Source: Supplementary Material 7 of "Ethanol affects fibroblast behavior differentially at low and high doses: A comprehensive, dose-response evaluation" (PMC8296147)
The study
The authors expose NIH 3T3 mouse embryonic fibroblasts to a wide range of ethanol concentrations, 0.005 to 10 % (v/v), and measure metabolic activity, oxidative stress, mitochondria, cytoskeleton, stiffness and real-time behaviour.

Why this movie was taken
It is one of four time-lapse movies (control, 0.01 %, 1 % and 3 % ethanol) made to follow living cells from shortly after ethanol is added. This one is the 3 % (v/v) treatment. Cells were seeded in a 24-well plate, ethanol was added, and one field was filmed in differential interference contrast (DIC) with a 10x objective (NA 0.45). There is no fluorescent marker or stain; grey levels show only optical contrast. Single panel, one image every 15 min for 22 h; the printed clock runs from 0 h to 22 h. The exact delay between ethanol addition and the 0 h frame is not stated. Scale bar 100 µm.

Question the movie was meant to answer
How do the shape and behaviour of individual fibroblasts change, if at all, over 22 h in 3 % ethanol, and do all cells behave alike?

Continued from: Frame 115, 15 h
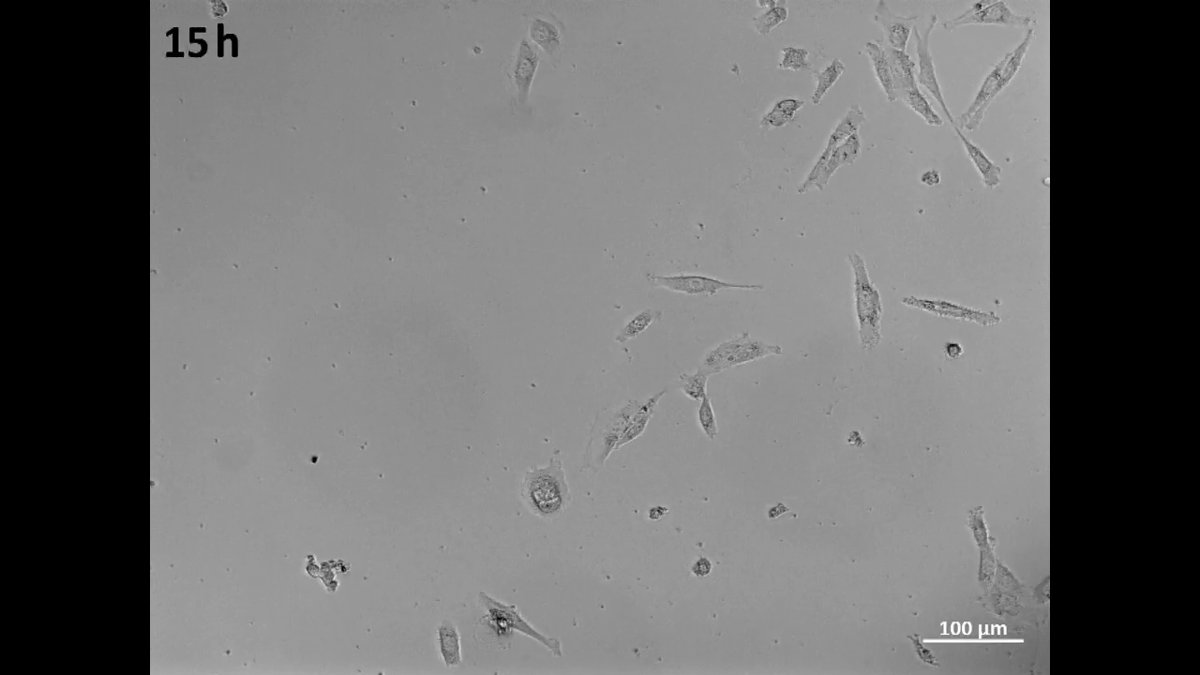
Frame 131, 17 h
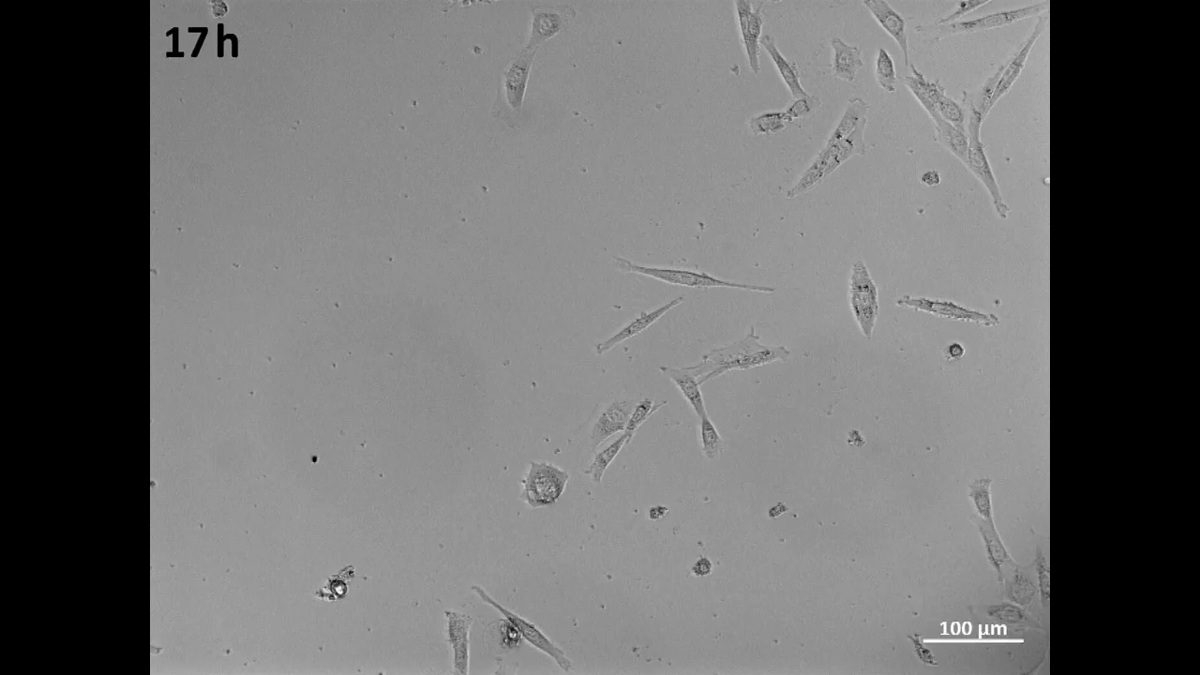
The fibroblasts are now strongly polarised and motile, with fast shape cycling. The long spindle at upper centre stretches from about 115 to 160 µm, and the compact cell that had crawled off nearby doubles to about 105 µm, so protrusion and new adhesion still outpace retraction there. In the central cluster, a small cell lets go of its neighbour and rounds, then respreads and rejoins it within about 2 h. The lower-edge cell also rounds briefly and re-elongates, with no second cell visible, so neither event shows division. Overlapping cells to the cluster's left separate into a flat cell and narrower bodies. In the upper right, the oval that had been two-lobed draws apart into two bodies joined by a narrow neck, which strengthens the case that it divided.

The lower spindle slides off the dark granular body, leaving it alongside; that favours surface attachment over my engulfment idea. The large cell withdraws its upper protrusion but keeps its bright compartments.

At lower left, the ragged cluster remodels its rounded lobes and contracts around one refractile sphere, probably apoptotic blebbing, though a surviving cell among debris is possible. Other granular bodies remain inert.

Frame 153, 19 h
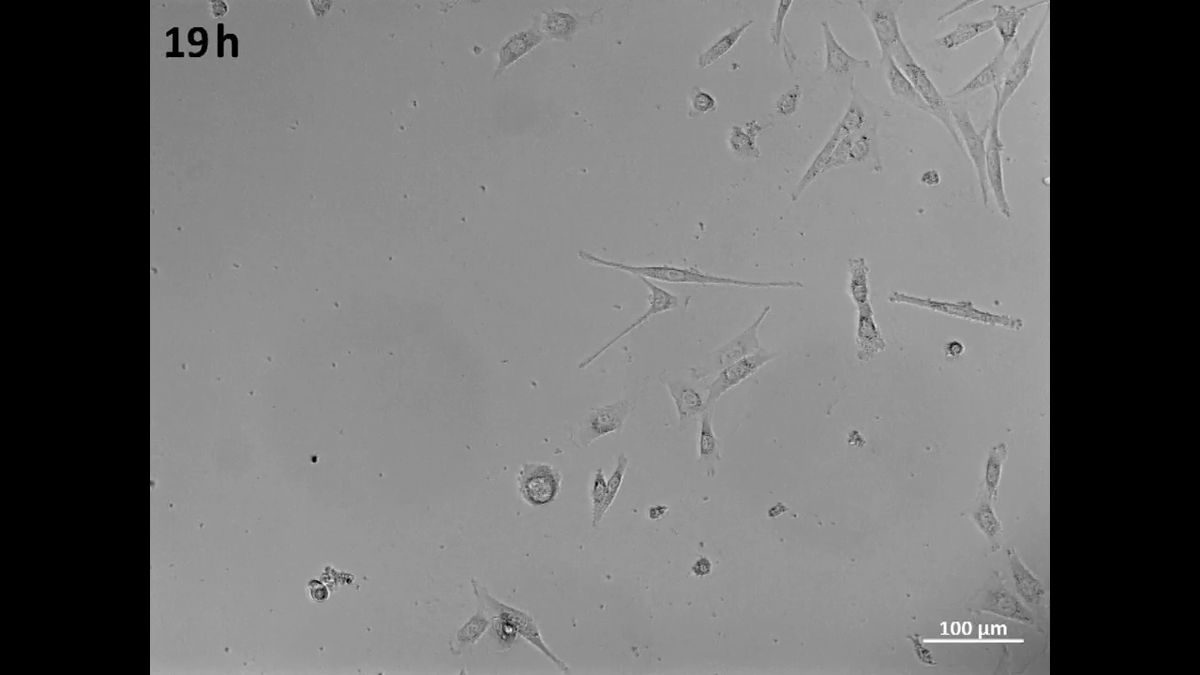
Division continues late in the exposure. The right-hand spindle shortens, rounds by 18 h, becomes a blebbing doublet one 15 min step later, then re-spreads as two daughters joined end to end over about 100 µm. This one was long-compact and slow to spread, so late starters can still assemble a spindle, divide and re-adhere at 3 % ethanol.

Polarised cells stretch further. The long spindle at upper centre goes from about 160 to 225 µm, while its neighbour gathers its body at one end, touches it and trails a thin tail, probably not yet released at the rear. The chained cells at upper middle let go of one another and compact; among them the two bodies from the earlier two-lobed cell draw a beaded strand between them before parting. Two narrow bodies slide off the flat cell left of the central cluster and form a V; since both were already present, this need not be a division.

The large cell rounds again without splitting, its thick centre bounded by a broad ring like the one it showed when round early on, suggesting retraction more than mitosis. The lower spindle covers the dark body again, consistent with surface attachment. The lower-left debris still shifts around its sphere, while the granular bodies stay inert.

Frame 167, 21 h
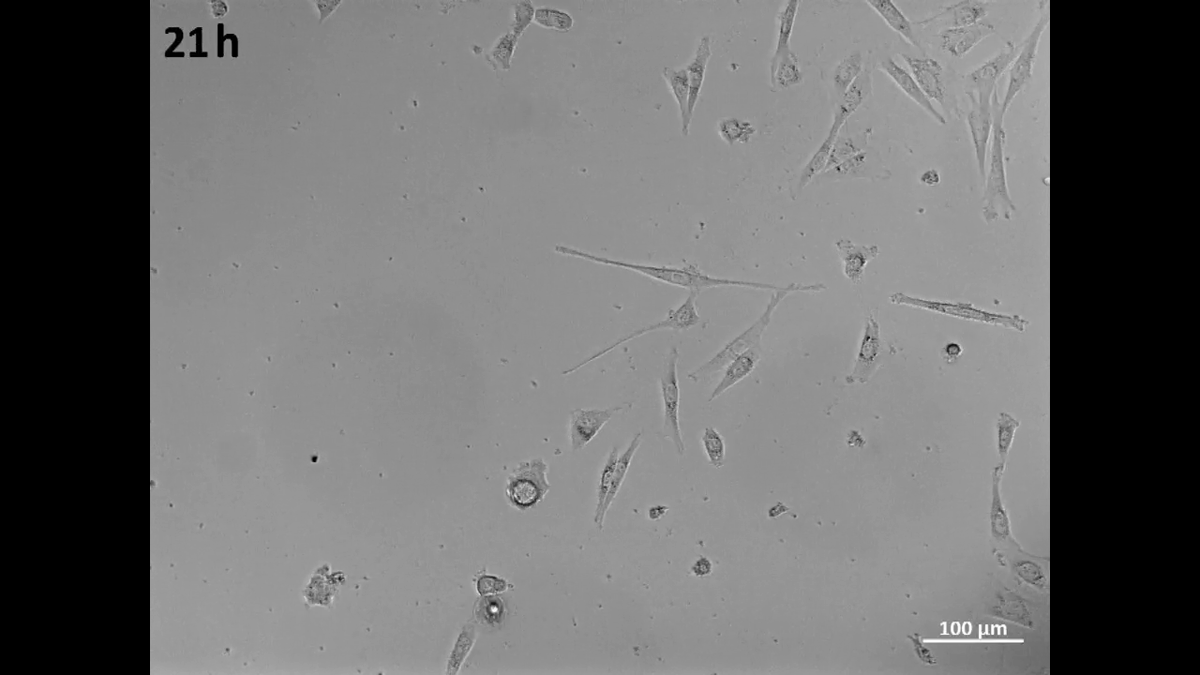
The fibroblasts keep dividing and crawling into the 21st hour, while many break and remake contacts. In the upper-middle pair, one cell rounds near 19.5 h, becomes two bodies one 15 min step later, and both re-spread beside their flat neighbour, so this is another completed division. The two daughters born near 18 h pull apart; one becomes a spindle while the other stays compact and knobbly. In the central cluster, the triangular cell leaves and stretches to about 105 µm, while the small cell lets go, rounds, rejoins it and lets go again. Two compact upper cells crawl up to join spindles.

The long spindle at upper centre passes 250 µm on its own near 20 h, then an adjacent cell's tip meets it, giving a span of about 270 µm. Its neighbour keeps its thin tail, implying persistent rear adhesion.

The lower spindle abruptly collapses into a refractile body beside the dark one, either entering mitosis or losing grip. The large cell re-extends a ruffled lobe while its thick ringed centre stays undivided, further arguing against mitosis. At lower left, the rounded lobes give way to a flattening mass, which favours a late-spreading survivor over apoptosis, though disintegration is possible. Several granular bodies remain inert.

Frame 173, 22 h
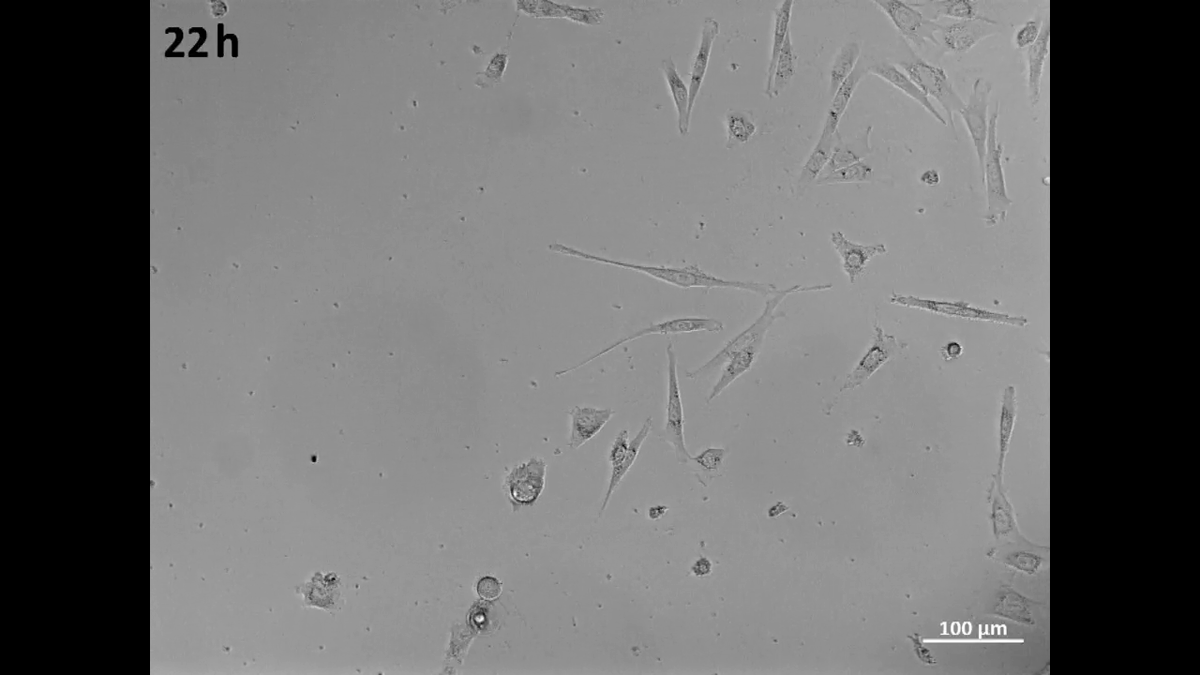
The fibroblasts end the movie still adhering, crawling and reshaping, so the 3 % ethanol treatment has produced divergent fates rather than uniform arrest. The long spindle's neighbour lets go of it, flattens and swings its front away while its thin tail stays anchored, so contact is released before rear adhesion. The spindle had already reached about 255 µm before the adjacent cell touched it, so its far process was its own. Where the two cross, it now thins until continuity is lost, and its final length can only be put between about 230 and 280 µm. The small cell regains contact with its elongated partner, and the right-hand compact cell spreads new processes.

At the top edge, an oval cell becomes a ribbon as a recently born neighbour pulls away on a thin strand. The collapsed lower cell smooths into a sphere about 25 µm wide. This favours mitotic rounding, but no split is seen. The large cell's ringed centre deforms without dividing. The lower-left mass spreads a flat fringe, which favours a living cell beneath debris. Several granular bodies remain inert, probably dead cells or fragments; one field cannot tell whether ethanol or poor attachment left them so.

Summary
These fibroblasts grip the surface through adhesions, push out actin-driven processes and contract with actomyosin, so changing shape reports a living cell. At 0 h the population was mixed: a few spindles, many compact cells with knobbly margins, and small granular bodies. Through 1–2 h, protrusions mostly came and went without travel. From about 3–9 h, many compact cells flattened into smoother spindles, and some began to crawl. The first division seen came near 8 h in the central cluster, and a wave followed: eight clear divisions between 8 and about 13 h, including the central spindle near 10 h, the upper right margin cell and both lower-right cells. Two more followed near 18 and 20 h, and a few are only probable. From 15 to 22 h, cells stretched, made and broke contacts, and trailed thin tails; a spindle at upper centre passed 250 µm. The large cell kept remodelling without dividing, and a lower spindle rounded by 21 h without a visible split. Several granular bodies never spread, and are probably dead cells or fragments.

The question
The movie answers it largely. Shape and behaviour clearly change, and cells do not behave alike. The 0 h and 1 h frames show mainly compact, rough-edged cells; by 9 h many have spread, and by 17 h and 22 h most responsive cells are elongated, motile or in contact, with more cells at centre, upper right and lower right. So 3 % ethanol did not cause uniform arrest or death here. Meanwhile several granular bodies stay in place and unchanged from 0 to 22 h, and the large cell follows its own course. The untreated control differs early: many cells are smooth and elongated within about 2 h, and one divides within the first hour. In 0.01 % and 1 % ethanol, divisions are seen by about 4 h. This fits an early, largely reversible delay at 3 %, but each dose is one field with its own starting state, so ethanol's share is not proved.

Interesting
First, spreading lagged for hours, then motility returned and divisions bunched within about 5 h. Cells may have been held before mitosis and released together, by adaptation or falling ethanol; slow attachment after seeding, or chance in a small field, could look similar. Uncovered losses can be large: in other work, 6-well plates lost roughly 40 to 57 % of 50–100 mM ethanol in 24 h (PMC10655227). The lag is clear; its cause is uncertain. Sealed versus open wells with ethanol measured over time, cell-cycle reporters, and ethanol added to already spread cells would separate these.

Second, the large cell held a changing vacuole-like compartment from about 9 to 15 h and repeatedly extended and withdrew lobes without visibly dividing. Macropinocytosis, engulfed debris or a polyploid, stressed cell could explain it. Its late broad ring may be only its thick centre, as when it was round early on. DNA and lysosome dyes with a fluid-phase tracer would test this.

Third, some late cells became very long, and the long spindle's neighbour held a thin tail from about 19 to 22 h. Rear adhesions may release slowly, through weak contractility or slow adhesion turnover. Control cells also become very long and trail thin tails, so this may be normal for sparse 3T3 cells rather than an ethanol effect. Live paxillin imaging, myosin staining and tail-lifetime comparison with the control would test it.

